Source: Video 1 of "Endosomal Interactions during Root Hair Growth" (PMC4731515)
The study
The authors film fluorescently tagged early and late endosomes in living Arabidopsis thaliana root hairs by spinning disc microscopy, and use particle tracking and kymographs to measure where the endosomes are and how they move. Root hairs are tubular outgrowths of root epidermal cells that elongate only at their tip.

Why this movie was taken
It is part of the basic description of the endosomal markers in growing root hairs of seedlings mounted in liquid medium. Three root hairs from different marker lines are shown side by side in greyscale, each labelled at the top. Left: GFP-FYVE (GFP-2xFYVE in the paper), which binds the lipid PI-3P, mainly on late endosomes. Middle: GFP-RabA1d, a small GTPase marking early endosomes/trans-Golgi network. Right: YFP-VTI12, a SNARE protein also used as an early endosome/trans-Golgi network marker. The printed clock runs from 0.0 to 62.0 s over 185 frames, about 0.34 s per frame if evenly spaced. No scale bar is visible, and it is not stated whether the frames are single slices or projections.

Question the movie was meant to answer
How are the compartments carrying each marker distributed along a growing root hair, and how do they move over time?

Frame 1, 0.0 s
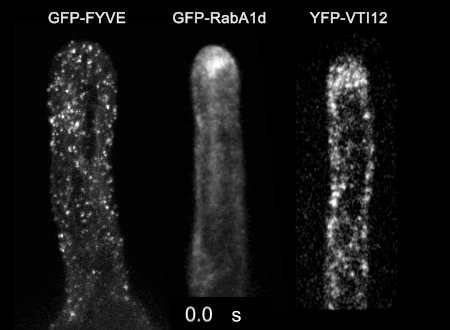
Each of these three root hairs is a single epidermal cell extension, which lengthens by fusing secretory vesicles with the plasma membrane at its dome while endocytosis retrieves membrane. The trans-Golgi network, which doubles as the plant early endosome, sorts both streams. Late endosomes carry cargo onward to the vacuole. In root hairs generally, myosins on actin bundles drive organelles along the shank, while finer actin supports the vesicle-rich tip. The movie asks how each compartment is distributed and moves within this polarised cell.

At the start, the two early compartment markers are already polarised. GFP-RabA1d concentrates in the dome, most strongly in a core just behind the apex, as a nearly continuous cloud, probably of vesicles too small and crowded to resolve, with faint lengthwise streaks in the shank. YFP-VTI12 fills a similar apical cap, then follows the peripheral cytoplasm around dark interior regions that are probably vacuole; its finest grains cannot be separated from detector noise. GFP-FYVE instead marks discrete PI-3P-rich late endosomes from dome to base, grouped below the tip and skirting an elongated dark space, also probably vacuole. This arrangement fits tip growth, but one frame shows neither elongation nor movement.

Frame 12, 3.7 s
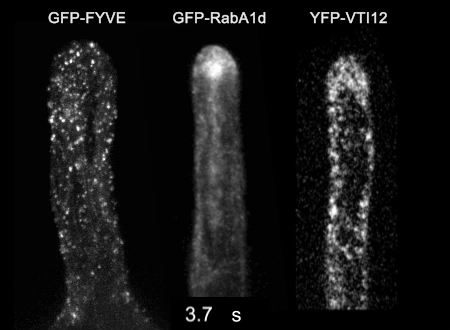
The cells stream their endosomes within seconds while keeping their overall polarity. In the FYVE hair, late endosomes rearrange through the dome and upper shank, yet several low on the flank and near the base barely shift and the elongated dark space persists, so mobility differs between individuals. This fits bouts of actomyosin transport alternating with pauses, although neither actin nor myosin is labelled.

The RabA1d vesicle core tightens slightly and slips baseward by about a tenth of the hair's width, while an axial streak leading from it becomes clearer. Faint texture along the flank already travels tipward and grains in the streak appear to move baseward. The streak is therefore probably a cytoplasmic strand returning material from the tip, though a small focus shift could also sharpen it.

The VTI12 cap becomes arch-shaped as a dark region, probably vacuole, intrudes beneath it. A compact cluster along one flank drifts baseward by about a quarter of the hair's width, and a curved band, possibly a cytoplasmic bridge, takes shape below it.

No dome visibly advances; typical root hair growth, about 1–2 µm per minute, would be hard to see in 3.7 s.

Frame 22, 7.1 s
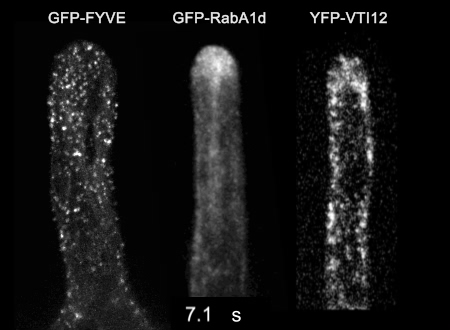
The RabA1d cell circulates material as a reverse fountain: fine signal travels tipward along both flanks and baseward in the central streak. Circulation and reverse-fountain streaming are the usual patterns in root hairs [PMC3953408]. The subapical core moves with the central stream to the base of the dome by about 6 s and fades there, so it is probably a travelling concentration of vesicles rather than a fixed compartment. Focus drift could contribute to the fading, but not readily to opposite movement on the flanks.

In the FYVE hair, an elongated late endosome body, or two touching endosomes, travels baseward beside the dark space by about a quarter of a hair width. Contact alone cannot show fusion. Endosomes low on the flank remain almost fixed, consistent with tethering or the absence of an active track.

The flank VTI12 cluster continues slowly baseward and lengthens into a strip, suggesting sustained transport or streaming. The curved band below it breaks into scattered spots, so it was at most a transient strand. The apical cap keeps its sharp boundary with the probable vacuole. No dome visibly advances.

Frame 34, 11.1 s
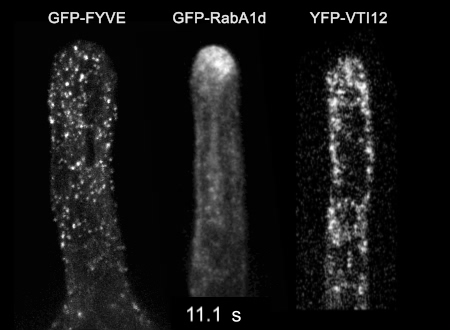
The cells replace vesicle pools and transport routes within seconds. In the RabA1d hair, a new bright core forms from about 9 s, nearer the apex than the faded one and toward one side of the dome, while the streak fades just beneath it. Signal still runs tipward along the flanks and baseward in the axis, so flank streams probably restock the dome and the centre drains it. The dome has not visibly turned, so the sideways position does not show a change in growth direction.

In the VTI12 hair, a thin strand spans both flanks by 9.8 s and becomes beaded by 11.1 s. It is probably a transvacuolar cytoplasmic strand carrying TGN bodies. TGN bodies move tipward inside the shank while those on the flanks move baseward, so this cell also circulates its TGN. A second, fainter band closes beneath the apical cap, while the flank strip breaks into spots.

The elongated FYVE body moves further baseward and separates into puncta, favouring clustered late endosomes over a fused one.

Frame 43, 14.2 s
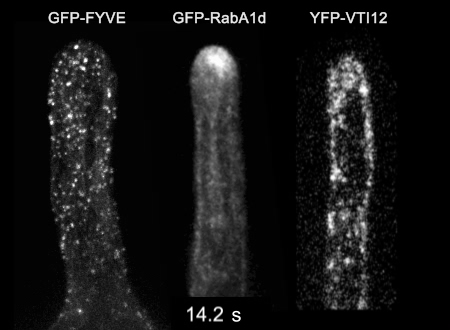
The VTI12 cell starts to export TGN from its apical cap. As the dark region, probably vacuole, reaches into the cap along one flank, TGN bodies leave the cap in a thin peripheral line whose brightest part runs baseward from about 12 s. On the opposite flank, TGN spots travel baseward by about half a hair width and condense into a compact cluster. The beaded cross-strand breaks into spots from about 12 s, and bodies between the flanks move tipward, so the breakup may partly be bodies flowing away.

In the RabA1d hair, the vesicle core shifts back toward the midline and tightens, while the axial streak becomes clearer deeper in the shank. The streak carries signal baseward, so it probably drains the dome rather than feeding the core.

In the FYVE hair, the thin row of late endosomes crossing the dark space disappears, probably another transient strand. One endosome near the apex and several along the flank and base hardly move, so even the dome holds paused or tethered endosomes.

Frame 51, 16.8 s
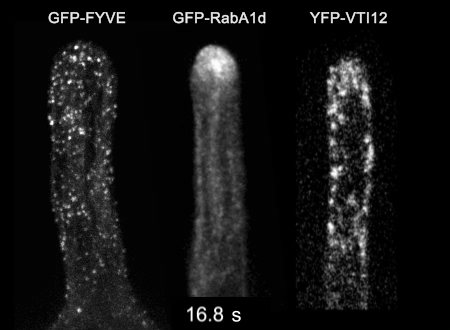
The VTI12 cell carries the TGN group that left the cap baseward along one flank, by about two-thirds of a hair width in under three seconds. On the opposite flank, the compact cluster stops, but a tail stretches baseward from about 15 s and breaks into separate spots by 16.5 s, so a paused group probably releases individual TGN bodies onto a track. The cap thickens again where it had been thin, and the dark region retreats slightly, so the TGN and vacuole domains push back and forth.

The FYVE hair does the reverse at its tip. Its elongated dark space, probably vacuole, extends tipward into the subapical region, and late endosomes regroup beside it. The same endosomes near the apex, flank and base stay parked.

In the RabA1d hair, the core loosens while the shank resolves into several parallel lengthwise streaks. Signal moves baseward in the central ones and tipward near the flanks, consistent with actin bundles of opposite polarity in central strands and cortex, as reported in root hairs [PMC3953408].

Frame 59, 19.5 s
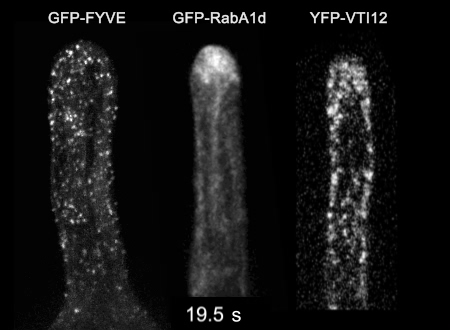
The cells organise their endosome traffic into lengthwise files with opposite directions. In the VTI12 hair, the bright TGN group from the cap runs another half hair width baseward along its flank and shortens. On the other flank, a compact cluster tilts and stretches within about a second into a narrow strip that persists to 19.5 s, probably drawn out along a shared track or by streaming. Between the flanks, TGN bodies line up and move tipward, probably in cytoplasm between dark vacuole-like regions.

In the RabA1d hair, the parallel streaks give way to one dominant axial strand that joins the dome's signal from about 18 s. The core spreads sideways, leaving a sharper boundary between vesicle-rich dome and shank. Since signal in this strand travels baseward, it probably removes material from the dome; the strength of strand and core need not match.

FYVE endosomes regroup subapically, while those parked low on the flank and at the base persist, supporting lasting local restraint.

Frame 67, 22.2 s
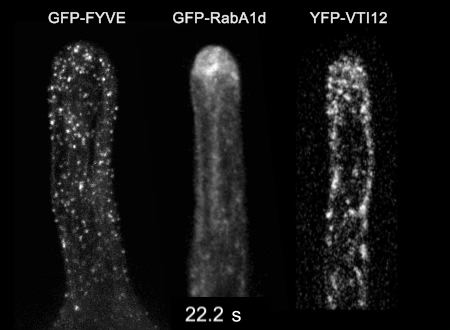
The VTI12 cell streams TGN bodies baseward along its flanks and tipward between them. The compact TGN group midway along one flank stretches baseward from about 20 s into a narrow strip, while the bright group opposite continues its run toward the base. From 20.6 s, TGN bodies inside the shank form a short spur against that flank, stopping before the other side. The spur shifts tipward with its neighbours, so it probably lies in moving cytoplasm between vacuole lobes, perhaps an incomplete transvacuolar strand. One bright TGN body on the strip's flank stays almost fixed, so transport and restraint coexist at the same level.

In the RabA1d hair, the spread core contracts by about 22 s into a small oblique focus that has drifted baseward to the lower dome, while the axial strand blurs just beneath it. The focus again ends as part of the outflow from the tip.

In the FYVE hair, the late endosome group low in the shank disperses within about a second, and a dark, probably vacuolar area widens below the dome. The endosomes parked on the lower flank stay put, and the bright basal one has just begun to edge tipward.

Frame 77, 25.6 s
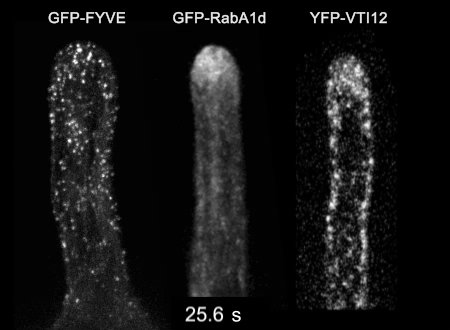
The VTI12 cell completes the inward spur as a cross-link, then loses it within about a second. TGN bodies turn the spur oblique by 23.3 s and join both flanks by 23.9 s, but only scattered spots remain at 24.6 s. The bodies move tipward as they do so, so the cross-link was probably a group passing through a transvacuolar strand, although tilt through the focal plane could add to its disappearance. The bright TGN group on the flank the spur grew from has become a longer file still running baseward. Opposite, the lower end of the strip creeps baseward toward a nearly fixed TGN body, probably slow transport beside a tethered compartment.

In the RabA1d hair, the oblique focus slides baseward to the foot of the dome and fades by about 25 s, leaving signal spread through the dome, again without visible tip advance.

In the FYVE hair, the subapical late endosomes stay clustered and the lower-flank endosome stays parked. The bright basal one moves tipward in small steps, by about a tenth of a hair width, so its restraint was reversible.

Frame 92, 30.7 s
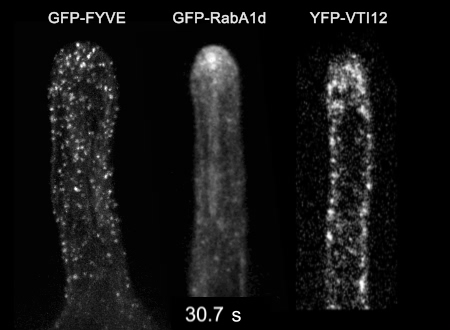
The VTI12 cell carries TGN bodies baseward along both flanks. The file that began at the cap condenses into one compact group, which slides about two-thirds of a hair width baseward after 27.3 s; it has now travelled some four hair widths in 18 s, so this run is sustained. Higher up, a single TGN body travels steadily the same way. Opposite, the body that had stayed almost fixed closes on its neighbour and moves baseward after about 28 s, so its restraint was probably temporary. Bodies between the flanks still move tipward, which points to circulation rather than one-way traffic. The apical cap meanwhile extends baseward and partly bridges the probable vacuole beneath it.

In the RabA1d hair, a vesicle core regathers near the apex, first to one side of the dome, then at the midline, while the axial strand sharpens by 28.3 s. The strand still carries signal baseward and the flanks carry it tipward, so the flanks are the likelier supply.

In the FYVE hair, the bright basal endosome runs tipward by about a third of a hair width. The subapical cluster spreads lengthwise, while several flank endosomes stay parked. No dome visibly advances.

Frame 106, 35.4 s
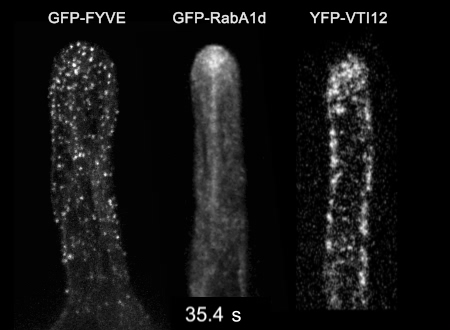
The VTI12 cell moves TGN bodies baseward on both flanks, but at unequal rates. On one flank, bodies draw out into long strips by 33 s; the lower strip slides on and thickens at its leading end by 35.4 s, while the group that began at the cap reaches the edge of the imaged region by about 34 s. On the other flank, bodies just below the cap set off after about 31 s and cover over half a hair width, but those lower down only creep, so local track activity or tethering probably adds to shared streaming. Meanwhile, TGN signal fills the notch in the apical cap, suggesting that vacuole is locally displaced.

In the RabA1d hair, the core brightens until about 32 s, then spreads into a fan as the axial strand becomes thin, sharp and continuous with it. Because signal in the strand moves baseward and flank signal moves tipward, the fan is probably vesicles converging from the dome into the return stream.

In the FYVE hair, the bright endosome from the base continues tipward by about a third of a hair width and joins those parked low on the flank, so the group there grows by arrival. No dome visibly advances.

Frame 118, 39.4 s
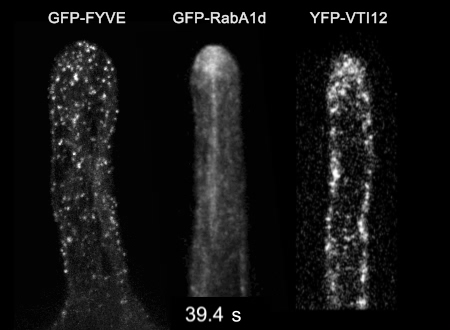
The VTI12 cell bunches its travelling TGN bodies behind slower ones. On one flank, trailing bodies move baseward by more than half a hair width while the lowest, oblique body barely shifts, so separate spots join into a strip by 37.4 s and then a compact cluster. Opposite, the upper strip also travels baseward, but the thickened group ahead of it has stalled. Local tethering or track congestion probably sets these stops, since uniform streaming would move all the bodies together; clustering does not show fusion.

In the FYVE hair, the bright endosome that came up from the base passes the parked ones and continues tipward by about a quarter of the hair's width, and a second follows the same flank. Travelling and parked endosomes share this flank, which suggests a common track that only some engage. Near the midline, late endosomes move baseward, so this cell also carries opposite streams.

The RabA1d cell keeps its axial strand, which becomes traceable further baseward, while the core stays diffuse. Signal in the strand still runs away from the tip, so a strong strand need not accompany a compact core. No dome visibly advances.

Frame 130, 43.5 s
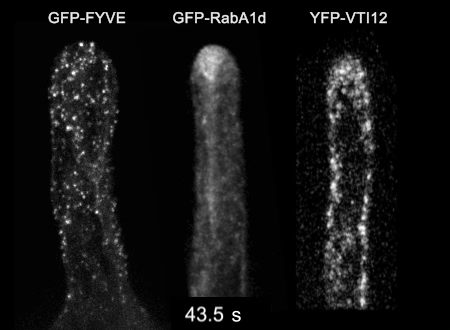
The FYVE cell keeps sending late endosomes tipward along one flank. The bright endosome leading this movement advances about another third of a hair width, with others following behind it, which strengthens the case for a shared track; midline endosomes go baseward. By 43.5 s the lower shank between the flanks has few endosomes, probably because vacuole occupies more of the imaged depth.

The VTI12 cell loosens its jam. From about 41 s the compact TGN cluster stretches baseward into a strip with an inward-pointing tail, then resolves into separate foci, so it was a queue rather than a fused body. Opposite, the thickened group remains almost stationary while bodies below it slide baseward. Deeper in the shank, TGN bodies between the flanks work tipward, probably in cytoplasm between vacuole lobes. The notch in the apical cap reopens, so the vacuole's displacement was temporary.

In the RabA1d hair, a wedge-shaped core gathers low in the dome by 42.8 s and sinks toward its foot as the strand beneath it fades. It is probably vesicles caught up at the entrance to the return stream, although strand signal could also have left focus.

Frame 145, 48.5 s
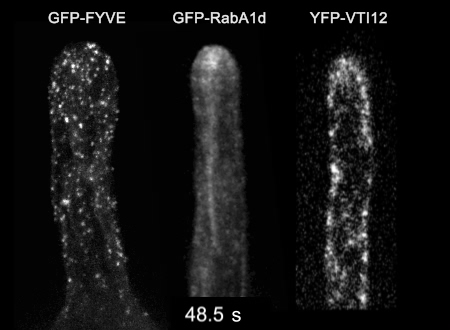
The VTI12 cell rebuilds its TGN queue on the flank where the previous one loosened. Bodies from higher up travel baseward and, by 47.8 s, pack into a compact group beside slower ones at nearly the same level. Repeated bunching there suggests a local tether or weak stretch of track, although chance encounters remain possible. From the opposite flank, an oblique spur pushes inward at 44.5 s and fragments by 45.8 s, probably another incomplete cytoplasmic strand. A faint band closes beneath the apical cap at 46–48 s, then opens, leaving the cap thinner above the probable vacuole.

In the RabA1d hair, the axial strand sharpens far down the shank while the wedge-shaped core shrinks toward the apex, again without a matching change in strength.

The bright FYVE endosome apparently advances tipward another third of a hair width, mostly before about 46 s and then more slowly, supporting start-stop transport. Endosomes reappear between the lower flanks, so their scarcity there was brief.

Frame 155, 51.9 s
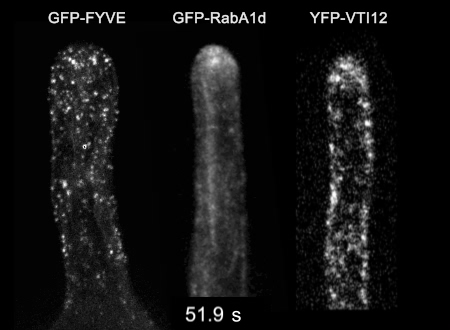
The FYVE cell moves late endosomes both ways at once. The bright one on the lower flank creeps tipward slowly until about 51 s, then speeds up, adding roughly a quarter of a hair width. Nearer the midline, another below the dome travels baseward by about a third of a width, if its identity holds through an early jump. Others keep the same two directions, tipward on this flank and baseward nearer the midline, which favours a circulating flow along oppositely directed tracks. The sharp ring on the midline endosome at 51.9 s is probably an image artefact of its saturated signal, not vacuolation.

The VTI12 cell carries its rebuilt TGN queue baseward again, by about half a hair width, while it narrows into a strip; the restraint at that level was therefore brief. Lower down, TGN bodies form a changing mesh between the flanks from about 49.5 s. Bodies there move mainly tipward, probably in cytoplasm threading between vacuole lobes.

In the RabA1d hair, the core tightens at 49.5 s, then spreads, and the upper axial strand later bends toward one flank. This suggests that the strand can be repositioned, though a focus shift could contribute.

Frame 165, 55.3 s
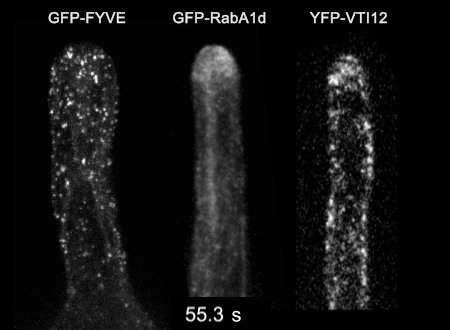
The VTI12 cell carries TGN bodies baseward on both flanks while holding one in place. The former queue slides about half a hair width, shortening by 53.6 s into a compact group with one body just behind it; on the opposite flank a file below the cap moves almost as far. Higher on the queue's flank, one bright body stays fixed throughout, so selective tethering, or a lack of motor engagement, probably acts alongside transport. The mesh lower in the shank breaks into fine, scattered signal, so those links were short-lived too.

The bright midline FYVE endosome continues baseward by about a quarter of a hair width, slowly until 54.6 s and then in a jump, which strengthens the case for start-stop transport. Its ring lasts until 52.9 s and then closes to a solid spot, which favours an effect of detector saturation or image processing.

In the RabA1d hair, the core disperses to fill the dome, weighted toward one side, while the bent upper strand only partly straightens. Signal still runs baseward along this strand and tipward along the flanks, so the circulation outlasts the compact core. No dome visibly advances.

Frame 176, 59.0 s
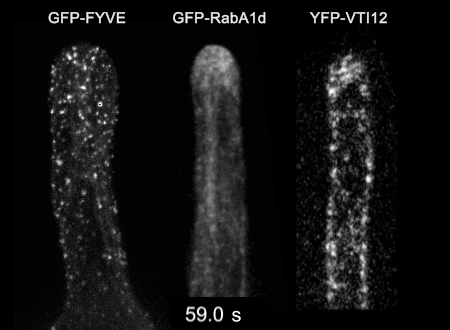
The VTI12 cell partitions its probable vacuole again. A stub of TGN bodies on one flank extends inward and spans the shank below the cap by about 57 s. This cross-link still holds at 59.0 s, supporting a transvacuolar strand that lasts at least two seconds. A shorter spur midway along the same flank retracts or leaves focus without crossing. The cap slants as the dark region pushes tipward on one side. Opposite the stub, trailing TGN bodies close on a slower leading body and bunch behind it, while the fixed body on the stub's flank remains parked, again favouring local restraint alongside transport.

In the FYVE hair, a bright subapical late endosome travels baseward by about 0.4 hair widths in small steps, so some runs are sustained. The ring appearing on it from 57.6 s may again be an imaging artefact.

The RabA1d core forms to one side from about 56.6 s, then spreads, while the axial strand persists.

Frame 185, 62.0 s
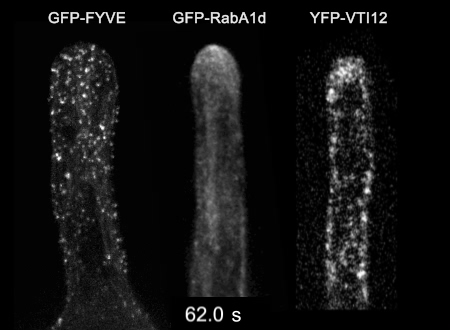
The VTI12 cell replaces one cross-link with another. The strand below the cap thins into scattered spots by 62.0 s, having lasted a few seconds, while a spur midway down the same flank grows inward from about 60 s and faintly spans the shank by 62.0 s, probably a new transvacuolar strand. Opposite it, the bunched TGN bodies stretch baseward into a strip by 60.7 s, then separate, so this was another temporary queue. The cap levels into a compact arch above the dark region.

In the FYVE hair, the bright subapical endosome travels baseward by another third of a hair width and loses its ring, which favours an imaging artefact. On the opposite flank, two endosomes creep tipward by about a tenth of a width, so traffic remains bidirectional, while a low flank endosome stays parked.

The RabA1d core disperses, leaving signal strongest near the apex, and the axial strand dims. The dome is still about 1.7 times as bright as the shank, against 2.0 at the start, so polarity weakens slightly but persists. Across the minute, details reorganise within seconds while the directions of flow last: RabA1d signal runs tipward on the flanks and baseward in the axis, and VTI12 bodies mostly the reverse. No dome visibly advances.

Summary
Root hair tips recycle membrane through the trans-Golgi network/early endosome (TGN), while late endosomes carry cargo toward the vacuole. In other work, actin and myosin drive much of this traffic, and organelles circulate or follow a reverse fountain [PMC3953408]. Here the three cells kept their polarity and carried persistent, opposed streams, while clusters and strands reorganised within seconds.

The RabA1d cell showed a reverse fountain: signal moved tipward along both flanks and baseward in the axial strand. Its vesicle core formed near the apex, drifted to the foot of the dome and faded, most clearly at 0–6 s and 9–25 s. It was diffuse at 62.0 s.

The VTI12 cell held an apical TGN cap above a dark, probably vacuolar, region. TGN bodies moved baseward along the flanks and tipward between them, and also tipward low on one flank. One group left the cap at about 12 s and ran some four hair widths or more, reaching the edge of the imaged region by about 34 s. Others queued and separated. Cross-links, probably transvacuolar strands, formed and broke near 10, 24, 57 and 62 s.

The FYVE cell moved late endosomes baseward near the midline from the first seconds. One basal endosome was parked until about 21 s, then ran tipward along a flank. Others stayed parked. No dome visibly advanced.

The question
The movie answers most of this. Distribution is clear: GFP-FYVE endosomes are discrete from dome to base, whereas RabA1d and VTI12 concentrate apically, with VTI12 bodies also following the flanks (0.0, 14.2, 48.5 and 62.0 s). Movement is directional overall but start-stop for individuals. Fast VTI12 flank runs cover about 0.2 hair widths per second (12–34 s), and RabA1d axial signal moves at a broadly similar rate. The FYVE basal run was slower, about 0.08 widths per second (25.6–35.4 s). RabA1d vesicles are too crowded to follow singly, but their collective flow is readable. There is no scale bar, endosomes may change focal depth, and the FYVE images renew only about every 0.6 s. The RabA1d dome edge moved by less than about 1% of the hair's width. Average wild-type growth of about 1.3 µm per minute [PMC3792037] should have shifted it several times further, so that hair was growing very slowly, paused, or filmed with stabilisation. One hair per marker cannot separate marker differences from cell differences.

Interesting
1. The RabA1d core re-forms near the apex, swings from side to side and drifts into the baseward stream. This could be surplus or recycled vesicles leaving the tip. The drift is fairly certain, but its cargo is not, and a true rhythm is unproven. Photoactivating RabA1d at the flank or apex, with growth measured over several minutes, would test it.

2. In the imaged planes, the VTI12 cell's streams run opposite to the RabA1d cell's: baseward at the flanks, tipward inside. I am confident of the directions, but different focal planes, vacuole shape or growth stage could explain the contrast. Imaging both markers in one hair through depth, with actin and tonoplast markers, would test this.

3. Parked endosomes persist while others pass nearby, and VTI12 queues form and dissolve. This suggests reversible tethering or local gaps in tracks. Pausing is fairly certain, its mechanism speculative. Co-imaging actin and ER, plus tracking in myosin mutants, could separate these explanations.

